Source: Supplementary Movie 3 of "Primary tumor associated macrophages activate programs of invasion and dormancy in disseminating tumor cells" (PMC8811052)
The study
The authors implant a glass window over the lung of living, anaesthetised mice and use multiphoton microscopy to follow single tumor cells that reach the lung, either spontaneously from an orthotopic breast tumor or after injection into a vein.

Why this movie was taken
The authors revisit the same lung fields every 8 h, so they used time-lapse imaging to check how individual cells behave between visits. This movie follows one disseminated cell that they class as extravascular (outside the vessels). Green: GFP-labelled tumor cell. Red: 155 kDa TMR-dextran injected into the blood, marking the vessel lumens. Both panels show the same field: left, red channel averaged to sharpen vessel boundaries; right, raw data. The tumor line (mouse E0771 or human MDA-MB-231) and mouse strain are not stated for this movie; it probably belongs to the spontaneous model. 33 frames; frame interval not given, no clock or scale bar (motility sessions lasted at least 8 h).

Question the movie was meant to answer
What, if anything, does the tumor cell do over time in position and shape relative to the nearby vessels?

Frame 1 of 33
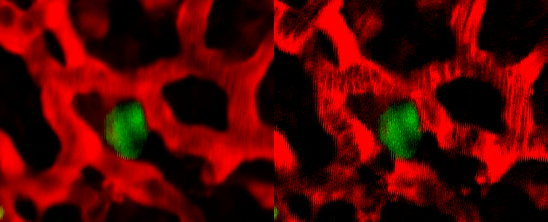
The lung's alveolar capillaries form a dense mesh around air spaces, where only a thin endothelium, basement membrane and epithelium separate blood from air. The 155 kDa dextran is large enough to stay mostly in plasma, so it outlines the lumens, while the dark islands between them are alveoli and their thin walls. Fine streaks within the vessels in the raw panel probably come from blood cells, which exclude dextran, passing during the scan, so this bed appears perfused.

The GFP-labelled tumor cell has arrived through this circulation and, by the authors' classification, has crossed the endothelium. It now sits in a gap of the mesh with capillaries close on several sides, as expected where tissue space is so scarce. Its body is compact and ovoid, wider than the adjoining capillary segments, with no long protrusion; GFP is uneven, perhaps because of the nucleus or cell thickness. Slight dextran overlap along one flank probably reflects a vessel above or below, since a single plane cannot exclude contact with a lumen.

The movie asks whether such a cell stays put, changes shape, migrates along vessels or re-enters one. This frame gives its starting position and shape, but cannot show whether it is motile, dormant or dying.

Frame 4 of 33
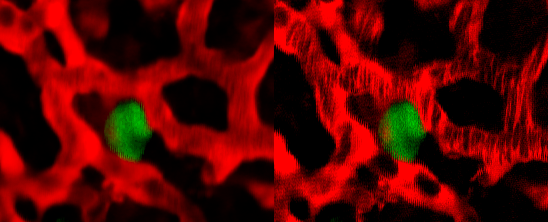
The tumor cell holds its place in the same gap between capillaries. Its outline stays compact, with no long process and no displacement along a vessel. The only hint of shape change is a small blunt bulge on the flank facing the neighbouring dark space, faint in the third frame and clearer now. This could be a slight cortical protrusion or a small shift of the imaging plane, so it needs to persist to count.

GFP halves in the second frame and then returns, together with the dextran in the capillary just above the cell. Breathing or focus drift is likelier than loss of protein or membrane rupture.

Raw dextran streaks differ from frame to frame in most capillary segments, which supports continuing blood flow. Not everything moves with it: a rounded dextran-excluding body, over half the tumor cell's width, stays against the vessel side of the cell's lower border, probably a leukocyte held in the lumen. A small GFP-positive body at the field's corner, perhaps another tumor cell or an autofluorescent leukocyte, leaves by the fourth frame while the vessels stay in register. The averaged vessels are identical throughout, so they serve only as a fixed map.

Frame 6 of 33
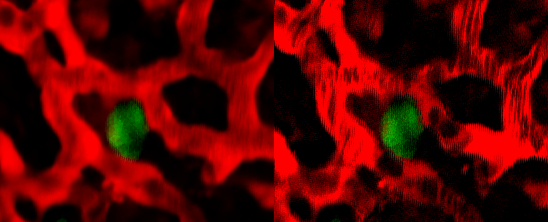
Blood flow beside the tumor cell is intermittent from one capillary segment to the next. By the sixth frame, the segment bordering the neighbouring alveolus has lost its streaks and filled with uniform dextran, while two rounded, dextran-excluding bodies sit at its end nearest the tumor cell. These are probably leukocytes: in the lung, neutrophils are often wider than capillary segments and pause as they squeeze through, leaving plasma with few moving red cells. The vessel on the tumor cell's other side showed a similar dark body in bright plasma in the fourth frame, which has since gone as streaks returned, so such pauses can clear. Other segments still streak, consistent with flow rerouting through the mesh.

The tumor cell stays in its gap, apparently undisturbed by these changes. Its blunt bulge flattens over the two frames, so it was either a brief cortical protrusion or a plane shift, not the start of migration. GFP dims again, unevenly, which fits a focus change.

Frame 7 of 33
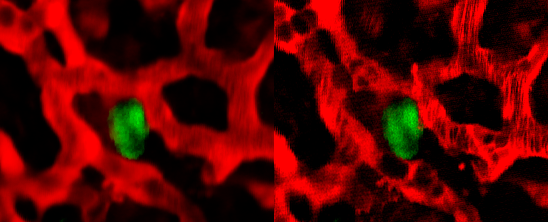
The pause in the segment bordering the neighbouring alveolus was temporary. The two dextran-excluding bodies have left its end nearest the tumor cell, and streaks have returned where the lumen held uniform plasma, so red cells are probably moving through it again. Smaller rounded shadows remain farther along, and a new dark-centred body appears in the segment on the opposite side of the tumor cell's gap. This fits blood cells, probably leukocytes among them, stopping briefly at changing points in the mesh, though single frames cannot show whether any one body moved between sites.

The tumor cell keeps its place through this clearing, as expected if it lies outside the lumen and is not pushed by flow. Its outline looks slightly narrower, with a slight bump against the reopened capillary, but this is within earlier frame-to-frame variation. GFP recovers its brightness, supporting focus as the cause of the dimming. The dim patch inside the cell persists, so it is probably a real feature such as the nucleus.

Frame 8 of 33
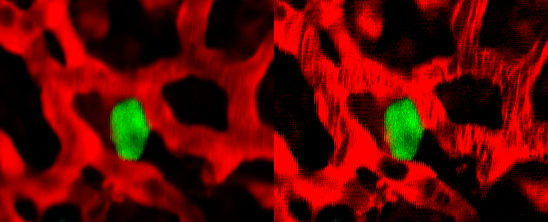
Blood moves more freely through most of the mesh around the tumor cell. The dark-centred body in the segment across the gap has gone, and the rounded shadows along the alveolus-bordering segment have given way to dense streaks, so these too were brief pauses rather than lasting plugs. The stretch of capillary diagonally below the gap instead holds smooth, bright dextran, probably plasma with few red cells, so flow still seems to be shared unevenly. The exception is the dextran-excluding body just beneath the tumor cell, which has been there since the start and stands out sharply against plasma. It is probably a leukocyte held in the lumen.

Dextran brightens across the whole bed while the alveolar spaces stay dark, giving no sign of leak. GFP brightens too, so a better focus is likelier than a vascular change.

The tumor cell keeps its position and ovoid form, and its dim patch persists. The slight bump against the reopened capillary has flattened, so it was not a sustained protrusion. Dextran overlap again shows on the opposite flank, which fits a vessel above or below better than dextran uptake or entry into a lumen.

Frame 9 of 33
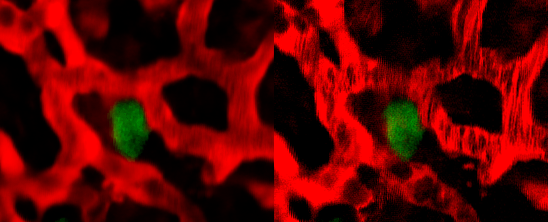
The tumor cell stays anchored in its gap while blood cells again redistribute around it. The vessel left of the gap and the junction below it now contain more rounded dextran-excluding shadows than a frame ago, probably leukocytes or clustered red cells slowing there, although a shifted plane could also expose different parts of the lumen. The body directly beneath the tumor cell is not one of the newcomers: it has been there since the start and only now begins to slide along the cell's lower border. The segment bordering the neighbouring alveolus keeps its streaks, so flow probably continues there.

The tumor cell's GFP dims by half, and the capillary just above it dims too, while the rest of the bed hardly changes. This local loss of both labels points to a focus change rather than GFP leaking from a dying cell. The faint dextran signal spreads more diffusely over the cell, as expected if a deeper or shallower vessel contributes, and it does not show uptake.

The cell's lower end looks more tapered, with a small corner toward the dark space beside it. With focus changing, this is not yet evidence of protrusion, and the cell body has not advanced.

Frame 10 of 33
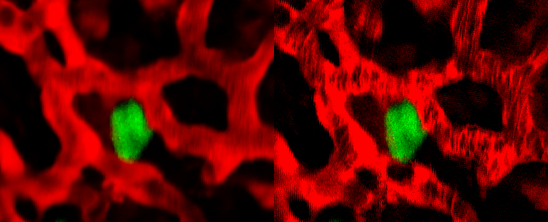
The tumor cell stays lodged in its gap, and its apparent thinning reverses. GFP and the dextran in the capillary above it recover together, which supports a focus change rather than cell damage in the previous frame. The lower end is blunter again, so its taper was not lasting remodelling. The small corner where the flank meets the dark space beside the reopened capillary persists and looks sharper. It may be a short cortical protrusion or the cell moulding to the tissue edge, but it has not lengthened into a process or drawn the body forward.

In the vessels, the rounded shadows left of and below the gap have partly given way to bright plasma and streaks, as expected of passing blood cells. The dextran-excluding body just beneath the tumor cell is better defined and has slid a little farther along the cell's lower border. It has been there since the start of the movie while red cells streamed past in neighbouring segments, so it is a slow or held cell, probably a leukocyte. Contact with the vessel wall near the tumor cell cannot be judged.

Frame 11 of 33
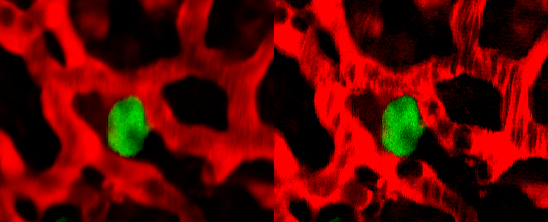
The capillary bordering the neighbouring alveolus is congested again. Dextran-excluding rounded bodies now line up at its end nearest the tumor cell, and the streaked lumen beyond them has filled with smooth, bright plasma. This repeats the pattern of the sixth frame, which suggests a recurrent pinch point where leukocytes, probably neutrophils, squeeze through and hold back red cells. In mouse lung, capillaries are narrower than 5 µm and neutrophils must deform to pass (PMC12126238). The segment on the alveolus's far side keeps its long streaks, so blood probably still bypasses the partial block.

The body just beneath the tumor cell makes its largest step so far, about a third of its own width along the cell's lower border, and is rounder. After ten frames almost in place it is coming loose, which suits a leukocyte held and then released.

The tumor cell is a smoother oval. Its flank corner stays at the same tissue edge without lengthening, so moulding is likelier than a growing protrusion. The cell sits marginally higher, but the surrounding vessels shift by a similar amount, so tissue motion explains this at least as well as crawling. Its dim patch, possibly the nucleus, is sharper toward the lower flank.

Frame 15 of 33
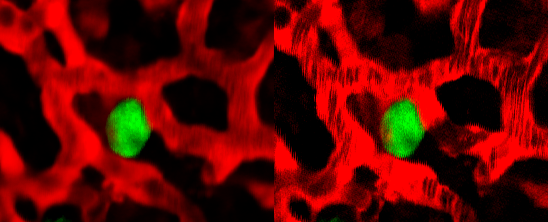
The capillary bordering the neighbouring alveolus clears and then blocks again. Its rounded bodies are gone by the twelfth frame and streaks fill the lumen through the fourteenth. In the current frame an elongated dextran-excluding mass spans the segment, with smooth, bright plasma at both ends. This third blockage at one site strengthens the case for a local narrowing. The mass could be one leukocyte stretched to fit the lumen or several cells in file. Streaks persist on the alveolus's far side, so blood probably still bypasses it.

The body beneath the tumor cell is gone by the twelfth frame, and smooth plasma fills its place. Having stayed through the first eleven frames and crept away over the last few, it was retained for a time and then released, as a leukocyte might be, and was not a fixed part of the vessel.

The tumor cell remains an oval in its gap throughout. Its slight upward shift has reversed, which favours tissue motion over crawling. The small corner where its flank meets the capillary edge stays at the same site, more consistent with moulding against fixed tissue than protrusion. GFP dims and recovers, and the internal dim patch fades in parallel with these changes, so its identity as the nucleus is less certain.

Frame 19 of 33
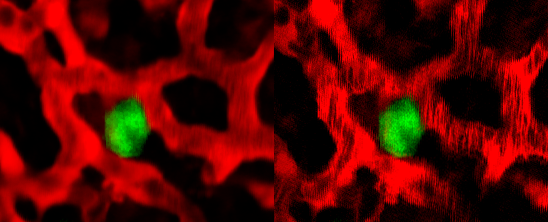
The third blockage beside the neighbouring alveolus breaks up in stages. In the sixteenth frame the elongated mass has been replaced by a smaller dextran-excluding body within the segment, while plasma on the tumor cell's side is still smooth. By the seventeenth, streaks have returned there, and they persist through the current frame. This fits a leukocyte, or a short file of cells, moving on and letting red cells re-enter. Repeated clearing suggests a narrow passage rather than a clot.

The capillary junction just beneath the tumor cell behaves differently, staying rich in smooth plasma throughout. Few red cells probably enter it, through uneven sharing at branch points or slow flow; whether the tumor cell contributes by pressing on the vessel cannot be told.

The tumor cell still sits in its gap. Its flank corner sharpens, then softens, without extending, and its slight sideways shift now coincides with blurred vessel edges, so tissue motion is likelier than crawling. A faint dextran streak in the alveolar space lasts one frame, giving no evidence of leak.

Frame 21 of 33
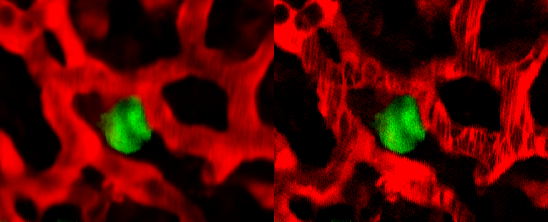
The tumor cell now makes its clearest shape change so far. By the twentieth frame a broad wedge of GFP-filled cell body points into the dim tissue pocket between it and the neighbouring capillary, while its opposite flank stays against the alveolus-side vessel; the cell's length-to-width ratio drops from about 1.35 to 1.2 in one frame. In the current frame the bulge remains but is shorter, with a fainter, ragged edge. The pocket's vessel borders barely move, so sideways tissue motion alone does not explain it. Actin-driven protrusion or pressure-driven blebbing is plausible. However, GFP inside the cell also redistributes, with a dim band now running down its middle, so a tilt or changed plane remains possible. The faint GFP patch at the field's lower edge, present on and off since the early frames, is no brighter than before and gives no separate sign of a plane shift. The cell body has not clearly advanced.

The bordering capillary fills with smooth plasma around an elongated dextran-excluding body, then dims as streaks and cell outlines return. Beside the neighbouring alveolus, streaks give way to closely packed, rounded outlines, probably blood cells moving slowly enough to be resolved.

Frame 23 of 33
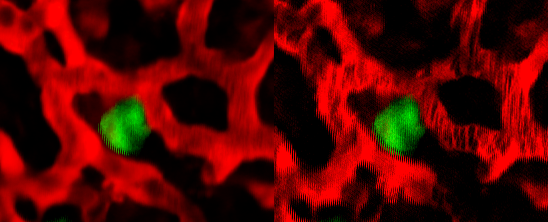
The tumor cell keeps its new, wider shape without moving through its gap. The ragged edge of the bulge smooths over two frames into a broad, rounded flank facing the neighbouring capillary, while the opposite flank stays against the alveolus-side vessel. Persistence since the twentieth frame makes a brief bleb less likely; slow cortical spreading into the free space is plausible, but no thin process leads and the cell body does not follow. The dim central band fades as the GFP evens out, which a changed plane could also produce. The GFP patch at the field's edge, probably another cell or part of one, brightens only to a level it reached before the shape change, so it does not settle the matter. Tissue motion serrates the cell's lower edge in the current frame, so small edge changes there cannot be trusted.

Beside the neighbouring alveolus, packed outlines become bright, curved plasma gaps and then evenly spaced dark bars, probably red cells passing in close file. The junction beneath the tumor cell remains largely plasma-rich.

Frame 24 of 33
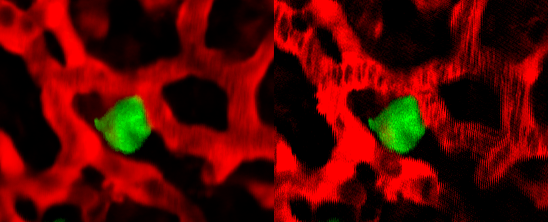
The tumor cell now extends a short, tapering process with a small knobbed tip from the flank that had been broad and rounded. It points across the tissue pocket to the edge of the neighbouring capillary, while the opposite flank stays against the alveolus-side vessel. The cell is therefore reaching out without relocating. Actin-driven probing of the interstitium or vessel wall is plausible, and this strengthens the case for active remodelling since the twentieth frame. GFP is also brighter and more even, so a better plane may have revealed a process already there, and contact with or entry into the lumen cannot be judged.

Rounded dextran-excluding bodies now occupy the junction beneath the cell, which had been mostly plasma; they are probably leukocytes or clustered red cells. Similar outlines line up in the capillary above the pocket, with smooth plasma beyond them, suggesting slow traffic there. Beside the neighbouring alveolus, the spaced bars give way to finer, irregular streaks, consistent with continued flow.

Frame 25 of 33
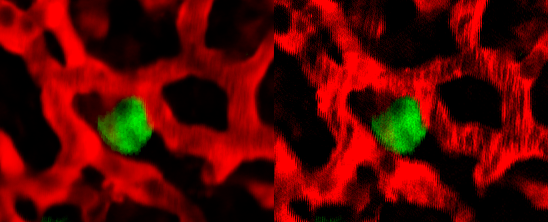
The tumor cell no longer shows the tapering process that pointed across the tissue pocket. That flank is blunt and slightly ragged again, though still broad, while the body keeps its place against the alveolus-side vessel. The process either retracted within one frame, as a short exploratory protrusion could, or left the plane. GFP is dimmer and patchier, with a dark area at the cell's upper end and more dextran overlap on the pocket-side flank, so a focus change is a serious alternative. This weakens the earlier case for active remodelling: only the wider flank has lasted, and no migration has followed.

Blood cells redistribute again. Beneath the tumor cell, the larger body farther out has given way to smooth plasma, but the one directly under the cell stays, where an earlier body was held during the first eleven frames. The row of outlines above the pocket has dispersed, so it marked no lasting plug. The plasma-filled capillary across the pocket now contains dark streaks, probably returning red cells. At the alveolus's far upper junction, a rounded, dim body replaces bright plasma, possibly a leukocyte passing through.

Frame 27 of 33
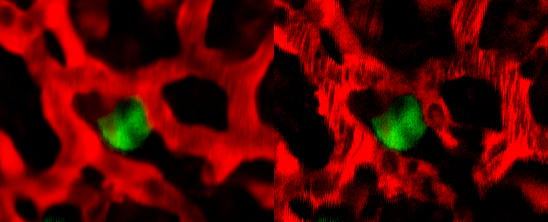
The capillary between the tumor cell and the neighbouring alveolus blocks again, more completely than before. It still carries streaks in the twenty-sixth frame. By the current frame, a rounded, rimmed dextran-excluding body, probably a leukocyte, sits beside the tumor cell with a short pocket of bright plasma behind it, and much of the lumen beyond has lost its dextran. A faint plasma line remains along the alveolar edge, so packed blood cells probably fill this stretch; local collapse or a tilted plane is also possible. The alveolus's far side keeps streaking, consistent with bypass flow. Beneath the tumor cell, further rounded bodies crowd into the plasma beside the one already held against the cell's lower border.

The tumor cell stays in place. Its pocket-side flank draws out to a point in the twenty-sixth frame, then blunts. This recurrence at the same flank modestly favours brief probing, though tissue motion serrates the edges in the sharper frame. GFP dims along the upper body while the lower edge stays bright, and the capillary above dims with it, so focus or tilt may contribute.

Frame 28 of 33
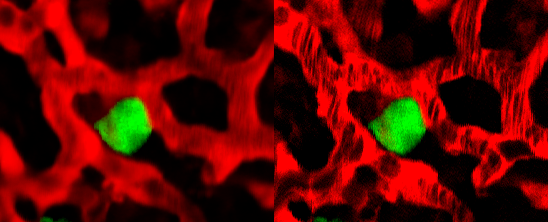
The blocked capillary between the tumor cell and the neighbouring alveolus is perfused again, so its lumen had not closed permanently. Dextran refills the stretch that was dark, the rimmed body beside the tumor cell is gone, and slanted dark bars, probably red cells, take its place. A dim mass and several smaller dextran-excluding bodies remain farther along, up to the next junction, so the obstruction has probably broken up into a file of blood cells. Dextran and GFP also brighten together, so a better plane may exaggerate the refilling. Beneath the tumor cell, smooth plasma replaces the newer bodies, but the one against the cell's lower border stays, now for its fifth frame.

The tumor cell stays in its gap, its alveolus-side flank against the reopened vessel. Its pocket-side flank is pointed again, reaching the edge of the capillary opposite. A similar point was seen both when GFP was bright and even (twenty-fourth frame) and when it was dimmer and patchy (twenty-sixth), so its coming and going does not simply follow brightness. Repeated brief probing at one site is plausible, but a tapered edge crossing the plane remains possible: a second GFP-positive body also brightens at the field's lower edge, from motion of that body or drift in depth.

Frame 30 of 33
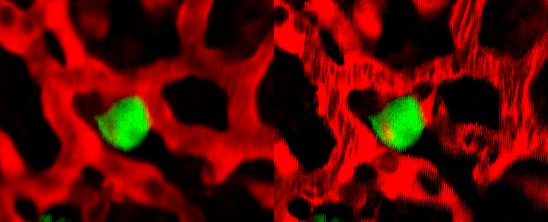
The capillary between the tumor cell and the neighbouring alveolus goes through another cycle of plugging and release. By the twenty-ninth frame its red-cell bars give way to smooth plasma that ends at a dextran-excluding mass at the next junction, as expected if slow leukocytes there hold back red cells. In the current frame that mass is gone, and curled plasma surrounds smaller bodies in the segment while a new rounded body sits beside the tumor cell's upper end. The alveolus's far side keeps streaking.

Beneath the tumor cell, the rounded body that came in the twenty-fourth frame still holds its place, and a larger dark body now appears in the plasma nearby. The same site was open plasma from the twelfth to the twenty-third frame, so a retained leukocyte is likelier than a fixed vessel fold, though a plane change could reveal one.

The tumor cell does not migrate. Its pocket-side tip blunts, then sharpens, while GFP stays bright, so dimming does not explain the change. Slight probing remains possible, but serrated edges show tissue motion. Stronger dextran overlap on that flank probably reflects a vessel above or below, not uptake.

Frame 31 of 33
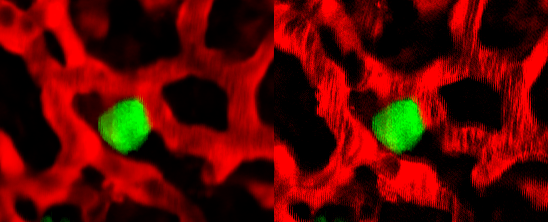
The capillary between the tumor cell and the neighbouring alveolus clears again. The rounded body beside the cell's upper end has gone, and fine streaks, probably red cells, replace the curled plasma farther along. Traffic now slows elsewhere: a large dextran-excluding mass appears in the capillary above the tissue pocket, with smooth plasma alongside it. This is probably a leukocyte or clustered blood cells at a branch point, though a plane shift could also darken the lumen. Beneath the tumor cell, the larger dark body has left the plasma while the smaller rounded one remains, as it has since the twenty-fourth frame, which further favours a retained cell over one drifting past.

The tumor cell stays in its gap, but its pocket-side tip is gone and that flank is blunt. GFP remains bright, so dimming does not explain the loss. Retraction of a short protrusion is possible, but the dextran overlap on that flank fades too, so a changed plane is at least as likely. The body does not advance.

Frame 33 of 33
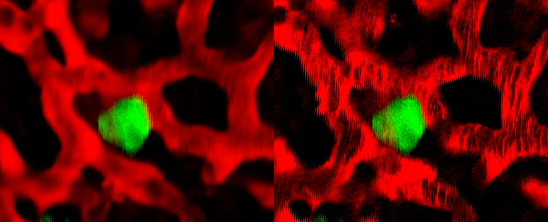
The tumor cell ends the movie in the same gap between capillaries, with no sustained migration, division or fragmentation, and no visible entry into a vessel. Its pocket-side flank is a blunt lobe with no pointed tip, and its lower end narrows. Stronger dextran overlap and dimmer GFP on that flank suggest a changed plane or tilt as much as cortical remodelling, so brief probing remains unproven. Over the session the outline has become nearly as wide as long, and its centre has drifted less than a tenth of the cell's length, away from the junction beneath; the vessels themselves moved less, so reshaping or tilt, rather than tissue motion alone, probably accounts for this. GFP that ends brighter than it began and an intact outline argue against death, although staying put does not establish dormancy.

Blood cells keep redistributing. The mass above the tissue pocket gives way to larger outlines, then to spaced dark bars, probably red cells in file, so that obstruction was brief. In the capillary across the pocket, streaks yield to a large oval dextran-poor area beside smooth plasma, possibly slow or clustered blood cells. The small body beneath the tumor cell persists, fainter, and is probably a retained leukocyte.

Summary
Blood carries plasma and cells through a mesh of capillaries wrapped around alveoli. The tumor cell sits in a tissue gap within that mesh. The frame interval is not given, so times are frame numbers. Through frame 19 the cell stays a compact ovoid, about 1.4 times as long as wide, with a small corner kept where one flank meets the alveolus-side capillary. At frame 20 it widens into the dim pocket between itself and a neighbouring capillary, while its other flank stays against the alveolus-side vessel. The wider shape lasts to the end, pointed in some frames (20, 24, 26, 28, 30) and blunt in others (21–23, 25, 27, 29, 31–33). The body never travels.

Traffic around it changes constantly. The alveolus-side capillary fills with dextran-excluding bodies, probably leukocytes, or with smooth plasma around frames 6, 11, 15, 27 and 29, and streaks, probably red cells, return each time. Flow on the alveolus's far side continues, probably as a bypass. Just beneath the tumor cell, one body stays through frames 1–11 and leaves, and another stays from frame 24 to the end. The averaged dextran does not change, so it serves only as a map.

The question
The tumor cell stays in place and changes shape modestly. Frames 1, 9, 19, 27 and 33 show it in the same gap, with no sustained migration, division, fragmentation or visible entry into a vessel. Frame-to-frame shifts reverse and fit tissue motion; a slow net drift of the outline's centre, under a tenth of the cell's length, does not reverse but accompanies the shape change. The outline goes from ovoid (frames 1–19) to nearly as wide as long, and intermittently pointed on the pocket side (frames 20–33).

The movie answers position clearly for this session, but shape only partly. Frame-to-frame GFP changes follow the dextran in the capillary just above the cell, not in a distant one, so local focus varies and active remodelling cannot be separated from a changed plane or tilt. Staying put does not itself mark a cell as extravascular: in the companion movie of an intravascular cell, that cell also keeps its place, but is about twice as long as wide. The classification is compatible with these frames but not proven by one plane, and dormancy is untested.

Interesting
1. The capillary touching the tumor cell plugs and clears repeatedly. This could be normal leukocyte transit, since mouse lung capillaries are narrower than 5 µm and neutrophils must deform to pass (PMC12126238), or the cell may compress the vessel. Recurrence is fairly certain; cause is not. Label neutrophils (Ly6G) and red cells, and compare transit times with segments away from tumor cells.

2. The wider flank persists from frame 20, but its tip comes and goes, in bright and dimmer frames alike. This could be anchored probing without migration. Confidence is low: the cell's GFP roughly doubles from the first frames to the last, and a second GFP body brightens at the field's edge from frame 25, so depth may have drifted. Fast z-stacks with an actin reporter would separate these.

3. Two bodies in turn are held at the junction beneath the cell (frames 1–11 and 24–33), with open plasma between. Retained leukocytes are likelier than a fixed vessel fold, because the first creeps away and the site clears; whether the tumor cell plays any part is unknown. Confidence is moderate. Leukocyte and endothelial labels in three dimensions would tell.

